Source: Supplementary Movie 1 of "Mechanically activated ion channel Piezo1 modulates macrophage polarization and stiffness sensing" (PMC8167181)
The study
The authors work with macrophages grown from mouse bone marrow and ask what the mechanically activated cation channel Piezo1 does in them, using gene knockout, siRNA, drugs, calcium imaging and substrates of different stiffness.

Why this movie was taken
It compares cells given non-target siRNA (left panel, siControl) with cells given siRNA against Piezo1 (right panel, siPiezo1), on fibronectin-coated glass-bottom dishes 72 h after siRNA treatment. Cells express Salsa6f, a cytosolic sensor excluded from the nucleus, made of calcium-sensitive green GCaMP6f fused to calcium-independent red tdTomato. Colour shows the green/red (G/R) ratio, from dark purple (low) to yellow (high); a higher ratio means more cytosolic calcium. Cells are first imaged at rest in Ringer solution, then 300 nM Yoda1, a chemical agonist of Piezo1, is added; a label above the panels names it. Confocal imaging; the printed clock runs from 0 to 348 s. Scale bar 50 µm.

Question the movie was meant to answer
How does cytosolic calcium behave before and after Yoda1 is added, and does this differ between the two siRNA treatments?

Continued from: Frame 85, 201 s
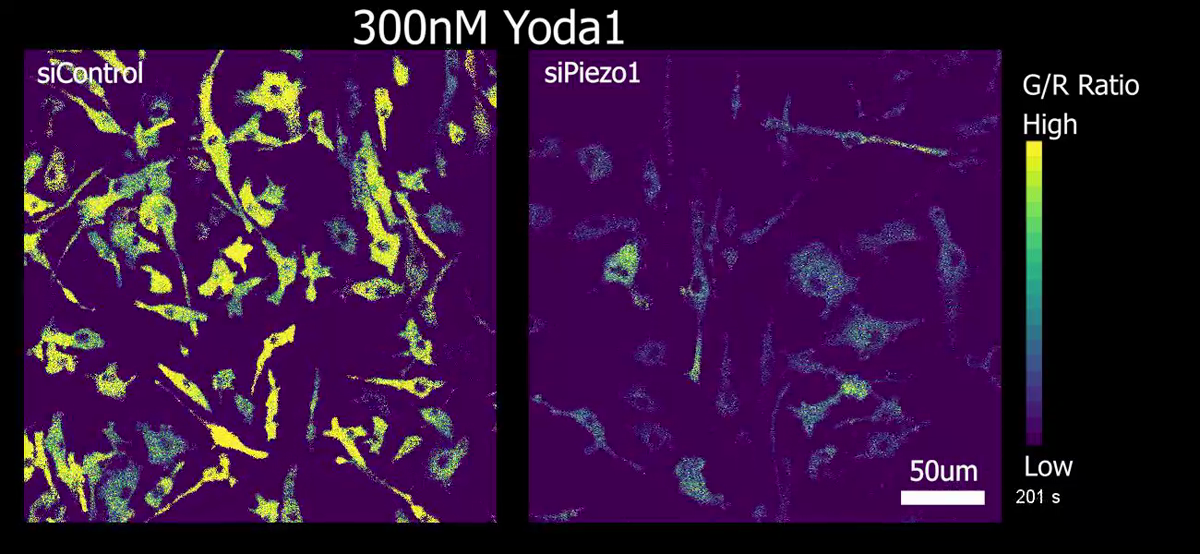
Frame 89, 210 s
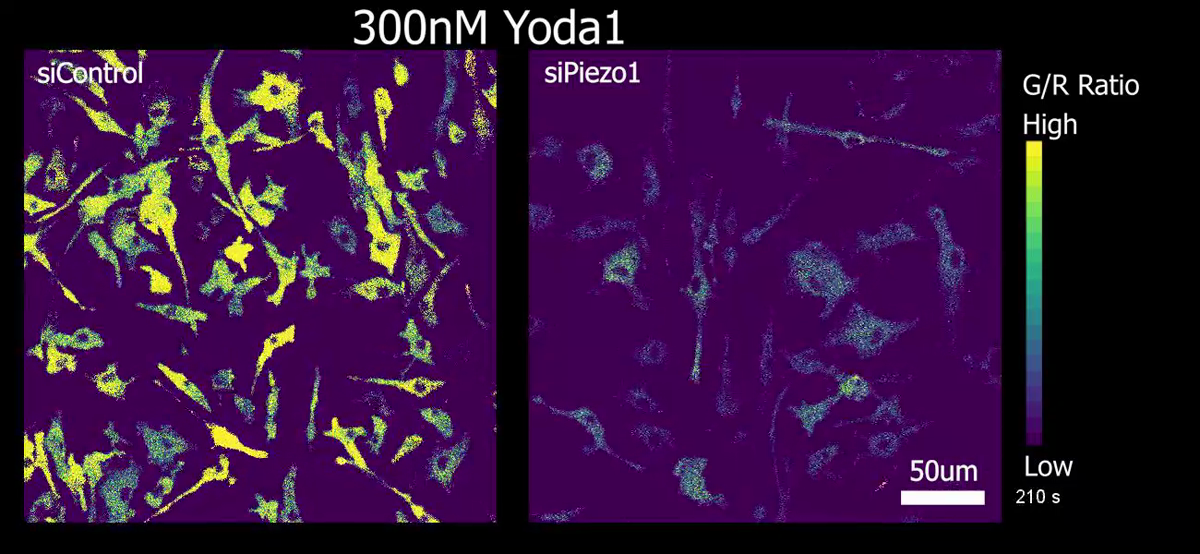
Calcium in the control macrophages is still swinging around a raised level about 90 s into Yoda1, and one cell now shows how fast the swing can be. A small star-shaped cell in the lower centre jumps from intermediate to near the top of the Salsa6f scale by 204 s, then falls back by 210 s. Steady influx alone would not produce such a brief spike, so a short burst of Piezo1 opening or calcium-triggered ER release, followed by rapid clearance, is more likely.

Elsewhere the changes are slower and opposed. The slender lower cell refills along its length as its upright neighbour empties, and a round cell fills through its body and tail while the compact central cluster declines. Adjacent cells thus continue to run on separate schedules.

In the knockdown field, the polygonal left-hand cell empties steadily after its 201 s peak, while the small clustered cell climbs until about 207 s and then falls; the long upper cell's process loses calcium by 210 s too. Even these fuller knockdown responses run out of step, and clearance appears able to end each of them, consistent with limited residual Piezo1.

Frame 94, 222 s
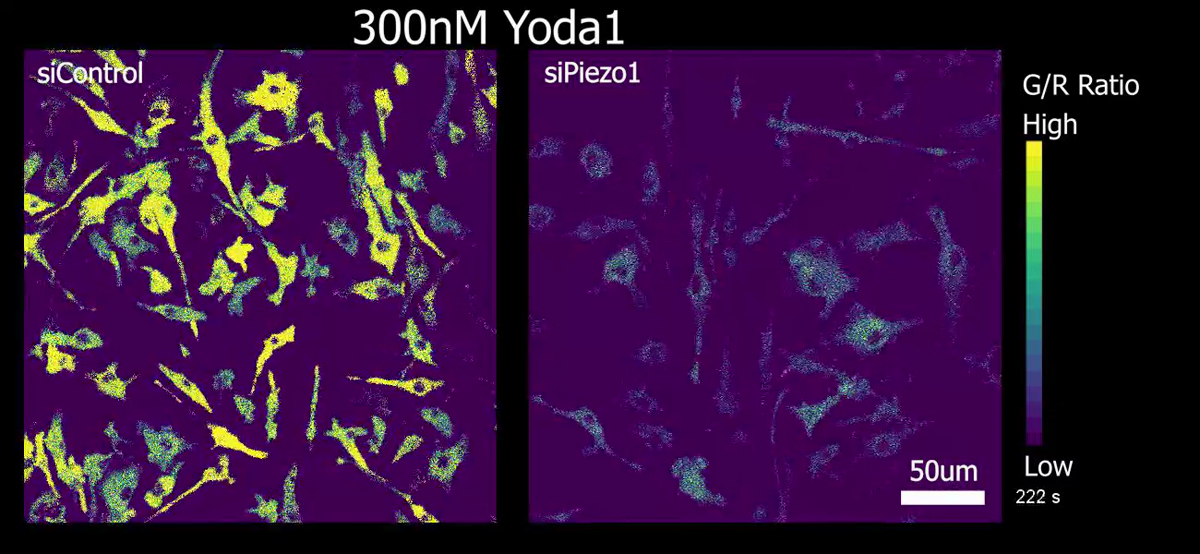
Calcium in the control macrophages remains high about 100 s into Yoda1, with influx and clearance still shifting locally. A long process from a left-hand central cell loses much of its Salsa6f signal by 213 s, while its body stays near the ceiling, then partly refills by 222 s. Its far end brightens around 216 s, before most of the shaft, so entry or ER release probably resumes locally rather than calcium simply spreading out from the body. The upright slender cell, probably the one that had just emptied, also refills. Within the compact central cluster, one cell climbs while its neighbour and a nearby star-shaped cell decline, so no common recovery has begun.

Among knockdown macrophages, the small clustered cell continues to decline and the vertical process loses signal at its lower tip. One broad cell rises modestly around its nucleus, so weak whole-body responses can still arise late. Residual Piezo1 or ER release could cause this, yet its calcium stays well below most control cells.

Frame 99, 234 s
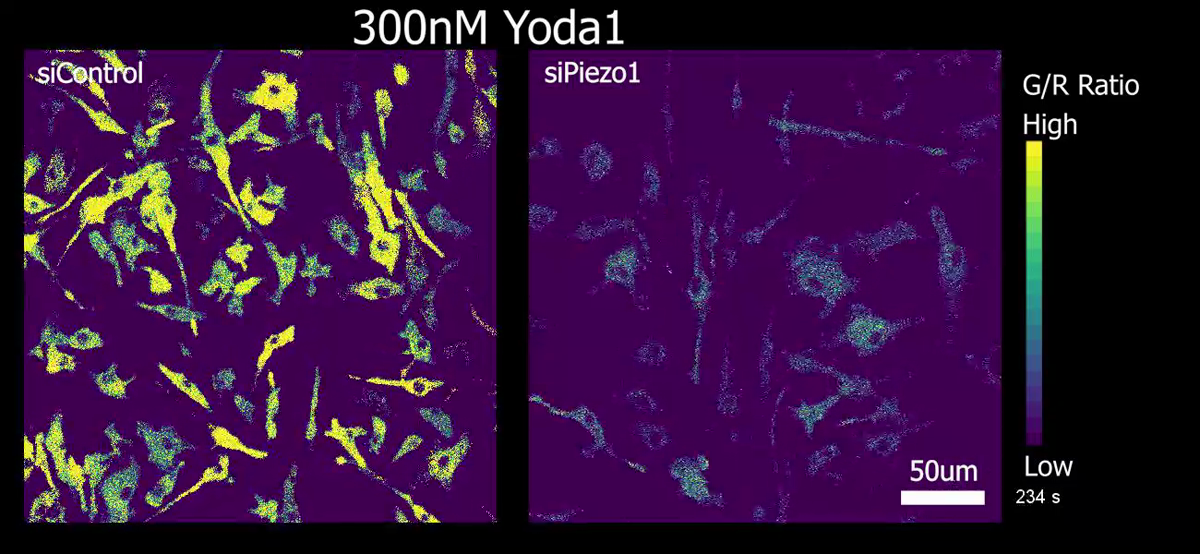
Control macrophages remain well above rest nearly two minutes into Yoda1, as influx and clearance keep shifting by region. The long upper cell loses calcium along its upper shaft and around its nucleus, mostly by 231 s, while its lower body stays at the top of the Salsa6f scale, so a single cell can hold different balances along its length. Meanwhile an elongated cell in the right-hand cluster refills to the ceiling by 231–234 s, and the small star-shaped cell and its forked neighbour in the centre decline.

In the knockdown field, the long vertical process fires again at its lower end: its signal is low at 225 s, near the top at 228 s and mostly gone by 231 s, while the cell body barely changes. Its recurrence suggests a local hot spot, perhaps residual Piezo1 clustered or under tension there, though ER release is possible. The lower-left cell then brightens at opposite process ends by 231–234 s, with its body lower, again favouring local sources over whole-cell entry.

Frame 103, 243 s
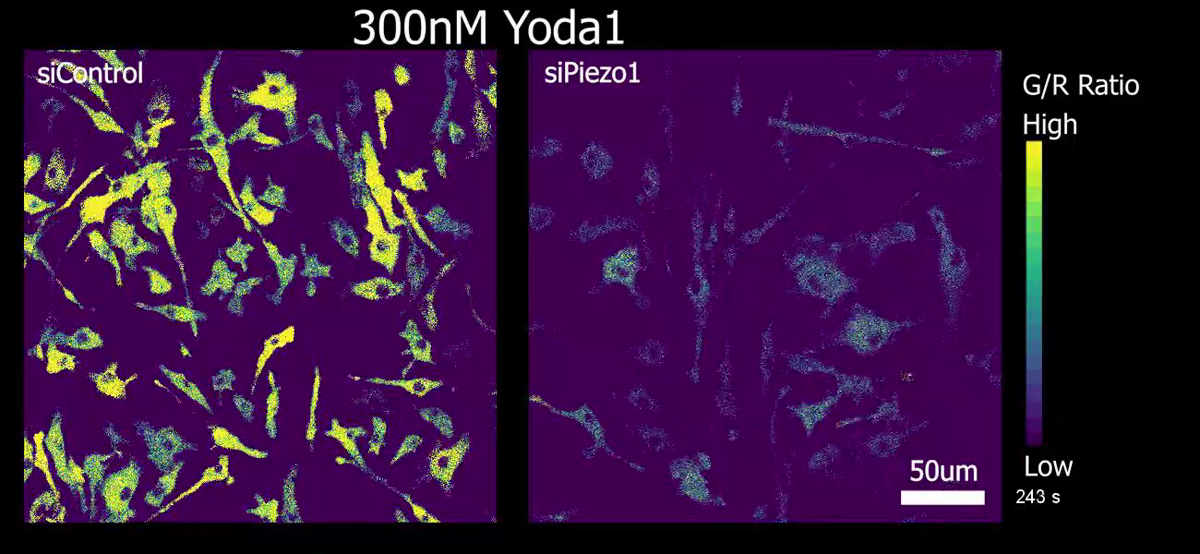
Control macrophages remain well above rest two minutes into Yoda1, but clearance gains on influx in several cells at once. An oblique elongated cell in the lower centre is near the top of the Salsa6f scale at 234 s and intermediate by 240 s, emptying first at its upper end; the horizontal cell to its right loses calcium along its process, and the small star-shaped cell and a forked lower cell also decline. Against this trend, an upright slender cell refills along its length and a spiky cell on the left climbs to the ceiling by 240 s. Refilling while neighbours empty still argues against washout or uniform desensitisation, and favours cell-specific Piezo1 entry or ER release.

Among knockdown macrophages, the polygonal left-hand cell that filled near 201 s rises again around its nucleus by 240 s and stays moderately raised, so the same cell responds repeatedly rather than a new one joining late. The lower-left cell loses the signal at one process end while the other outlasts it, supporting independent local sources. Two thin processes brighten at 240 s and largely fade by 243 s, so clearance still ends such events quickly.

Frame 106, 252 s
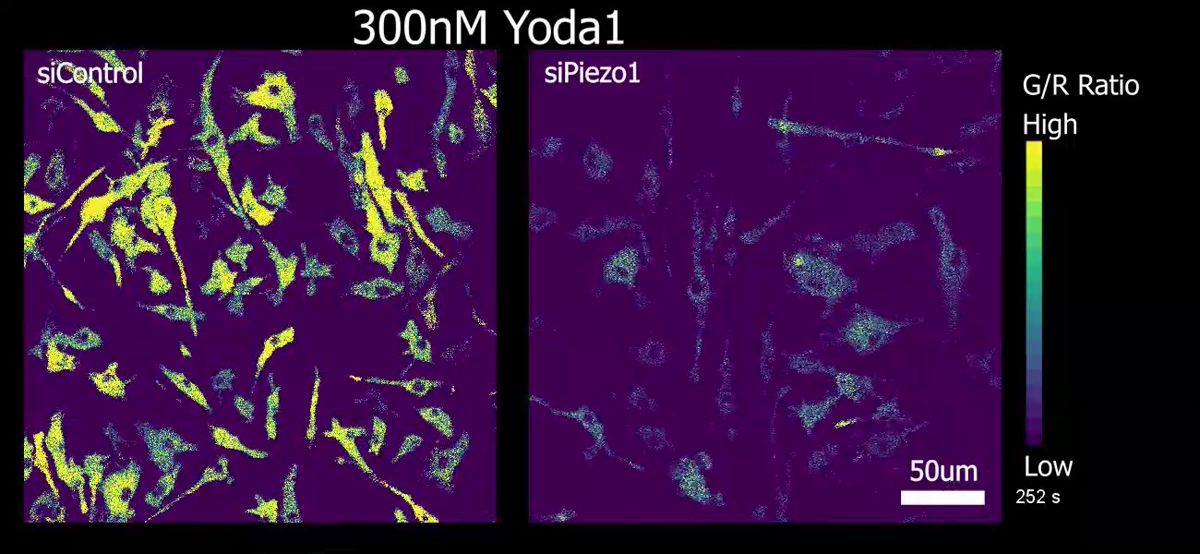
Clearance continues to outpace influx in several control macrophages about 130 s into Yoda1, while others refill, so the population stays well above rest. The right-hand spindle-shaped cell and a broad cell near the lower right fall from near the top of the Salsa6f scale, mostly by 249–252 s, and the long upper cell loses calcium along its upper shaft and, to a lesser degree, around its nucleus. The oblique lower cell that emptied at 240 s climbs again by 249 s, and a star-shaped central cell brightens from one side. The forked lower cell refills its long process by 252 s. Falling and regaining calcium under continuous agonist suggests reversible shifts in Piezo1 entry, possibly with ER release and refilling, rather than permanent channel inactivation.

Among knockdown macrophages, the long upper cell rises first near its branch junction by 249 s, then sharply near the opposite end by 252 s, while the shaft between stays lower. A broad cell also develops a bright patch near one edge. Both favour separate local sources, perhaps residual Piezo1 or ER release. The polygonal left-hand cell eases.

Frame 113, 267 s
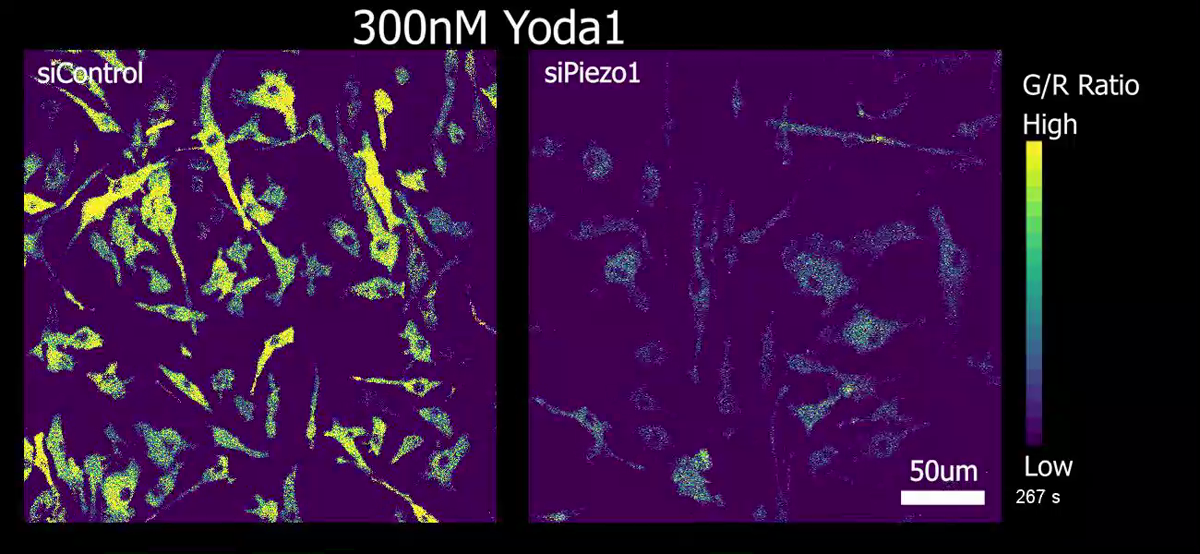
Calcium in the control macrophages stays above rest almost 150 s into Yoda1, and in some cells refilling visibly starts in processes and then reaches cell bodies. The long upper cell, which had lost calcium along its shaft and partly around its nucleus, regains a higher Salsa6f ratio along its lower shaft by 258 s, then in its body by 264–267 s. A flat horizontal cell likewise brightens at one tip by 258 s and at the opposite tip by 261 s, with only a modest rise between them. Local Piezo1 entry in thin regions could start these rises, with diffusion or calcium-triggered ER release carrying them inward. Meanwhile the left-hand central cell's long process empties and several compact neighbours decline, so clearance is winning there.

In the knockdown long upper cell, the far-end signal fades as the branch junction brightens by 258 s; both then subside, and a mid-shaft spot appears at 267 s. These separate sites fit local sources better than one travelling signal. The broad cell's patch fades, while a lower-edge cell gains one by 264 s, so knockdown signals in this interval remain mostly confined.

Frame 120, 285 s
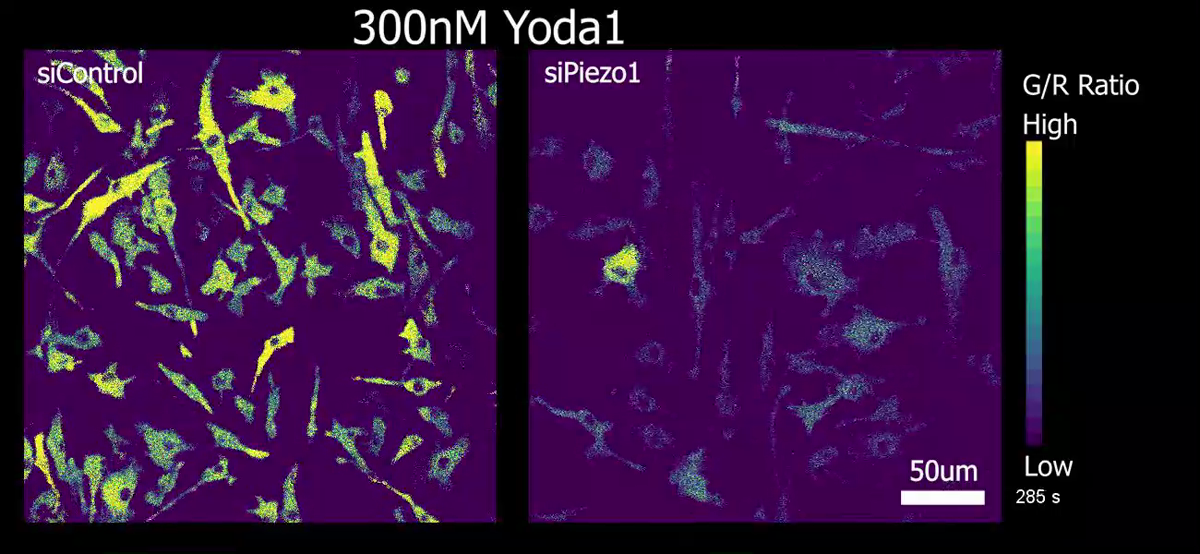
One knockdown macrophage again lets calcium rise through most of its cell body, the strongest whole-cell response in this population. The polygonal left-hand cell, which had already filled near 201 s and risen again near 240 s, climbs from 273 s on one side of its nucleus, then around it, and nears the top of the Salsa6f scale by 279–285 s. Its peaks now recur roughly every 40 s, which looks more like repeated filling and clearing than one delayed entry. siRNA depletion usually varies between cells, so this one may have kept more Piezo1, with calcium-triggered ER release perhaps amplifying and pacing the entry. Most other knockdown cells stay low, and the lower-edge cell loses its patch.

Control macrophages remain well above rest and unsynchronised. The branched central cell's thin arm brightens along its inner part by 273 s, at its far tip by 276 s as the inner part dims, and fades at the tip by 282 s, so the rise appears to move outward before clearance ends it. The left-hand central cell's long process dims by 276 s, while the lower cell of the right-hand cluster fills by 276 s, then eases slightly.

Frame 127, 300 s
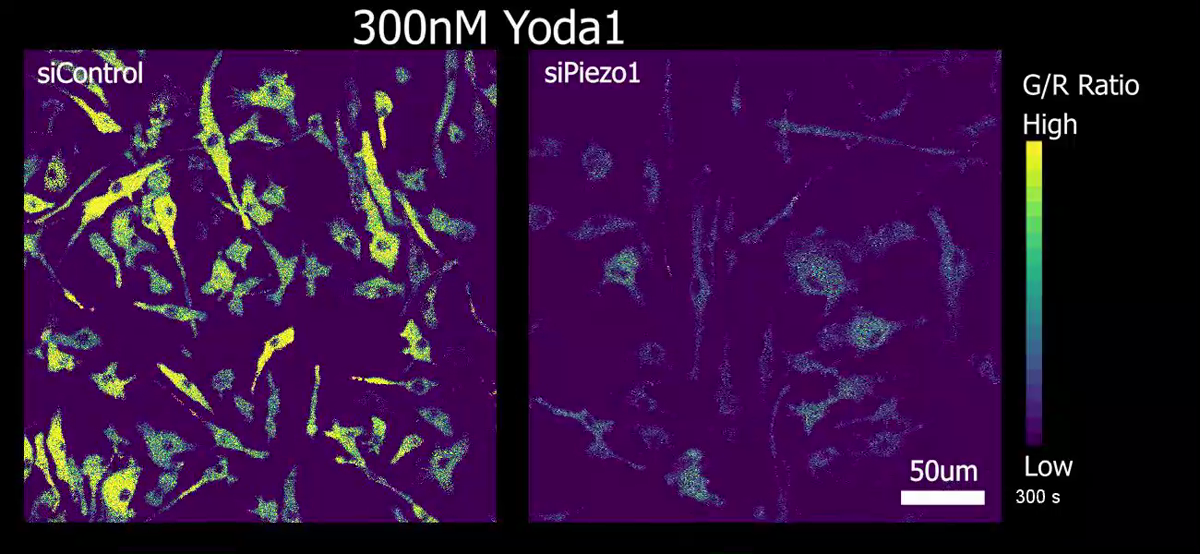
Clearance now ends the strongest knockdown response: the polygonal macrophage stays near its peak until about 288 s, then falls to an intermediate Salsa6f ratio by 297 s. This whole-cell rise, like its earlier ones, was therefore transient. Residual Piezo1 entry, perhaps boosted by ER release, could fill this cell briefly but not hold it full against pumping. Most other knockdown bodies stay low, with only a thin oblique process brightening modestly toward its tip.

Control macrophages remain well above rest three minutes into Yoda1, although their average rise has shrunk to about two-thirds of its peak. The left-hand central cell, whose long process had emptied, refills from its body and the adjoining part of the process between 288 and 297 s; the outer process follows only at 297 s and has faded again by 300 s, so process-first filling is not universal. A star-shaped cell in the compact cluster peaks at 294–297 s and eases by 300 s, while the broad upper cell declines and the large round lower-left cell fills. Refilling this late argues that Piezo1 entry, possibly with ER release, persists in individual cells even as clearance gains across the population.

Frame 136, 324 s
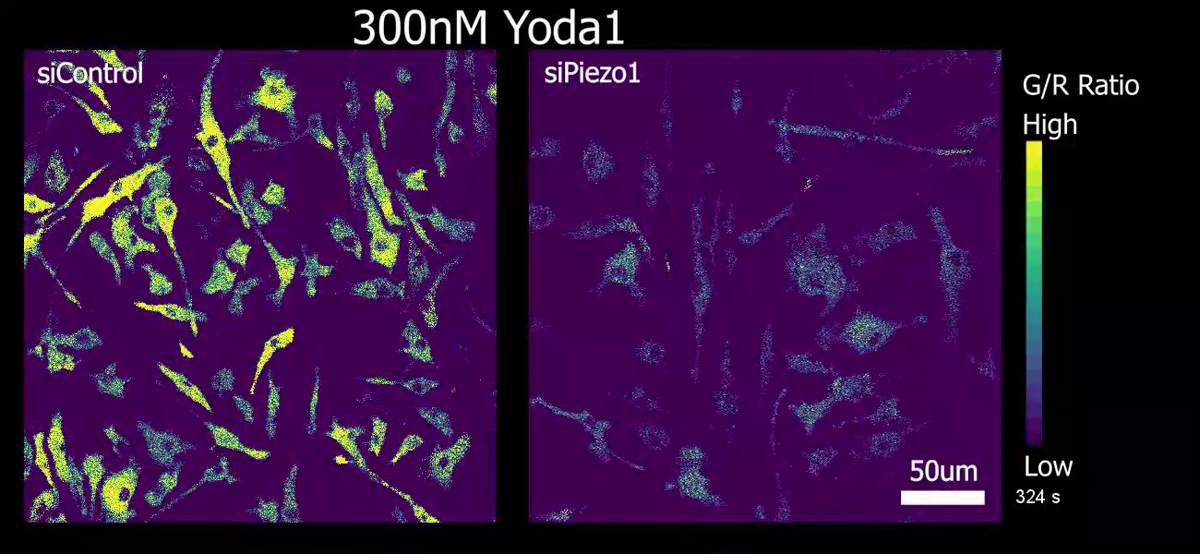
Control macrophages still show fresh calcium rises more than three minutes into Yoda1, alongside clearance in neighbours. Two cells rise at similar times: an oval cell beside the right-hand cluster jumps from intermediate to near the top of the Salsa6f scale at 312–315 s, then falls by 321 s, while the branched central cell fills by 312–315 s and empties more slowly. Similar upswings with different recoveries suggest that clearance, or how long Piezo1 entry or ER release lasts, varies between cells. The flat horizontal cell brightens again at one tip by 321 s and inward by 324 s, suggesting a recurring local source. Meanwhile the upright slender cell empties after 306 s, and a long right-hand cell drops by 324 s.

Knockdown macrophages stay mostly low, and the polygonal cell does not refill. By 324 s, small signals appear at the long upper cell's far end, an oblique process tip and a thin process near the polygonal cell, consistent with sparse residual Piezo1 or local ER release.

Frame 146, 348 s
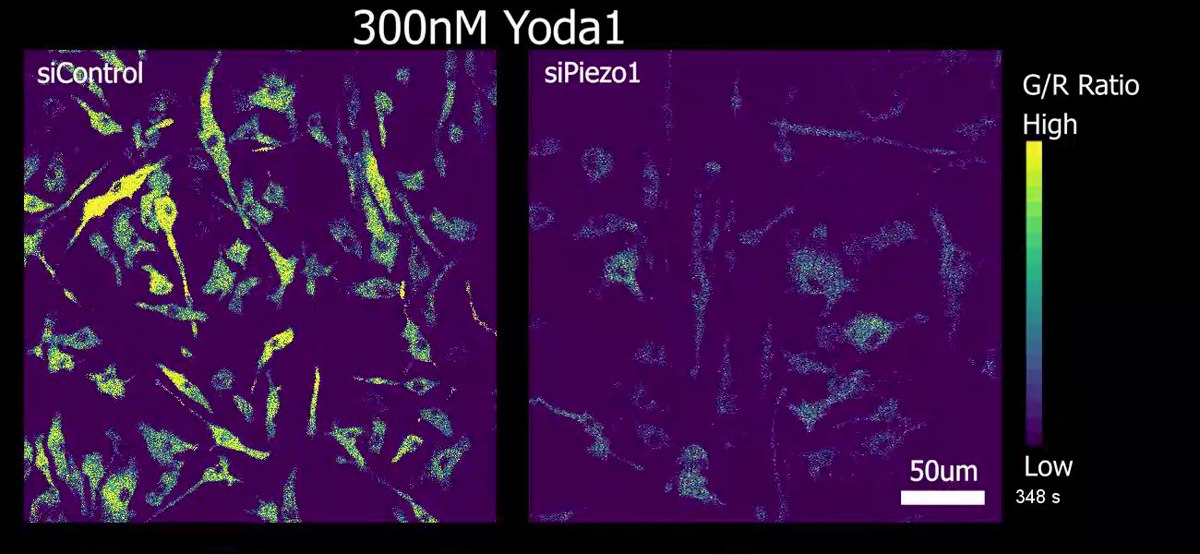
Clearance is gaining on influx across much of the control population almost four minutes into Yoda1: the average rise is down to a little over half its peak, but most cells remain above rest and some still refill. The long upper cell eases, mostly below its nucleus, and the lower cell of the right-hand cluster falls to intermediate by 336 s. The compact central cluster peaks again near 336 s, then declines. The oblique lower cell empties by 339 s and refills by 348 s, as calcium returns along the left-hand central cell's long process. The flat horizontal cell dims at its first tip, then brightens at the opposite one at 339 s, consistent with more than one local source. Because Yoda1 slows Piezo1's fast inactivation [PMC4456433], slower desensitisation or stronger pumping is the likelier cause of the downward drift, with Piezo1 entry or ER release driving refills.

Knockdown macrophages have become quieter: only weak, local signals remain, mainly a brief flicker in the lower-left cell around 330–333 s and one edge of the polygonal cell near 336–348 s, and a few broad bodies stay modestly raised. With similar resting calcium, their weaker responses throughout support Piezo1 as the main route of Yoda1-evoked entry, though residual channels or ER release may contribute.

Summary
Resting macrophages keep cytosolic calcium low by balancing leak against pumping. From 0 to 117 s both populations stayed near baseline, apart from one brief control-cell signal at 66 s. Yoda1 makes Piezo1 open more easily, so calcium can run down its steep gradient into the cytosol. From 120 s control macrophages responded, often in thin processes first: half of the outlined cell regions had doubled their displayed ratio by 126 s and all by 144 s, many reaching the top of the Salsa6f scale. The control average then held a plateau until about 200 s and declined slowly, keeping about 55% of its peak rise at 348 s. Beneath that smooth average, neighbours emptied and refilled on separate schedules as influx, clearance and probably ER release balanced differently in each cell. Knockdown macrophages mostly stayed low, with local, passing signals such as the process-end burst at 144 s; their average rise reached only about 15% of the control one. Two cells filled more fully: a small clustered cell (135 and about 207 s) and the polygonal left-hand cell, which fired repeatedly, most strongly at 201 and 279–291 s, probably through residual Piezo1.

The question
Cytosolic calcium is low and similar in both treatments before Yoda1 (0–117 s). Afterwards it rises quickly, strongly and for minutes in the control macrophages, but weakly, locally or briefly in most knockdown cells. The movie answers the question clearly at a qualitative level: compare 0 s with 144 s, then 201, 252 and 348 s. The difference supports Piezo1 as the main route of the Yoda1 response. Its true size remains uncertain, because the control signal reaches the scale's ceiling and each treatment is one field, with fewer knockdown cells. Knockdown efficiency and calcium-free medium are not shown, so depletion and ER release cannot be assessed here. No vehicle addition is shown either, but in the paper's Supplementary Movie 2, Ringer alone was followed by similar numbers of small marked events in control and knockdown cells. Some local knockdown signals here may therefore reflect solution flow or spontaneous activity rather than residual Piezo1 responding to Yoda1.

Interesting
Control cells empty and refill out of step under continuous Yoda1 (150–348 s) while their average drifts down. In the paper's Supplementary Movie 5, calcium also falls during continued 300 nM Yoda1 on the stiffer gels (20–280 kPa) and rises again with 5 µM, so the drift probably reflects a shifting balance of entry and clearance rather than exhausted cells. The asynchrony could come from reversible Piezo1 gating or cycles of ER release and refilling. I am confident of the asynchrony, not the cause. Removing external calcium mid-response, or blocking SERCA or IP3 receptors, would separate entry from release.

Calcium often rises first in thin processes (120–135 s), and a knockdown process fires repeatedly near one end (144, 192–201, 228 s). Geometry alone could explain the early filling, but the recurrence suggests a local hot spot, with moderate confidence. Imaging endogenously tagged Piezo1 alongside fast membrane-near calcium imaging, with ionomycin as a geometry control, would test this.

One knockdown cell rises again and again, with peaks near 162, 201, 240 and 285 s, about 40 s apart. That spacing resembles a calcium oscillation, perhaps ER release triggered by a little entry through remaining Piezo1, but uneven depletion and Piezo1-independent release are both possible; my confidence is low. Staining the same cells for Piezo1 after imaging, and repeating in knockout macrophages, would distinguish these.

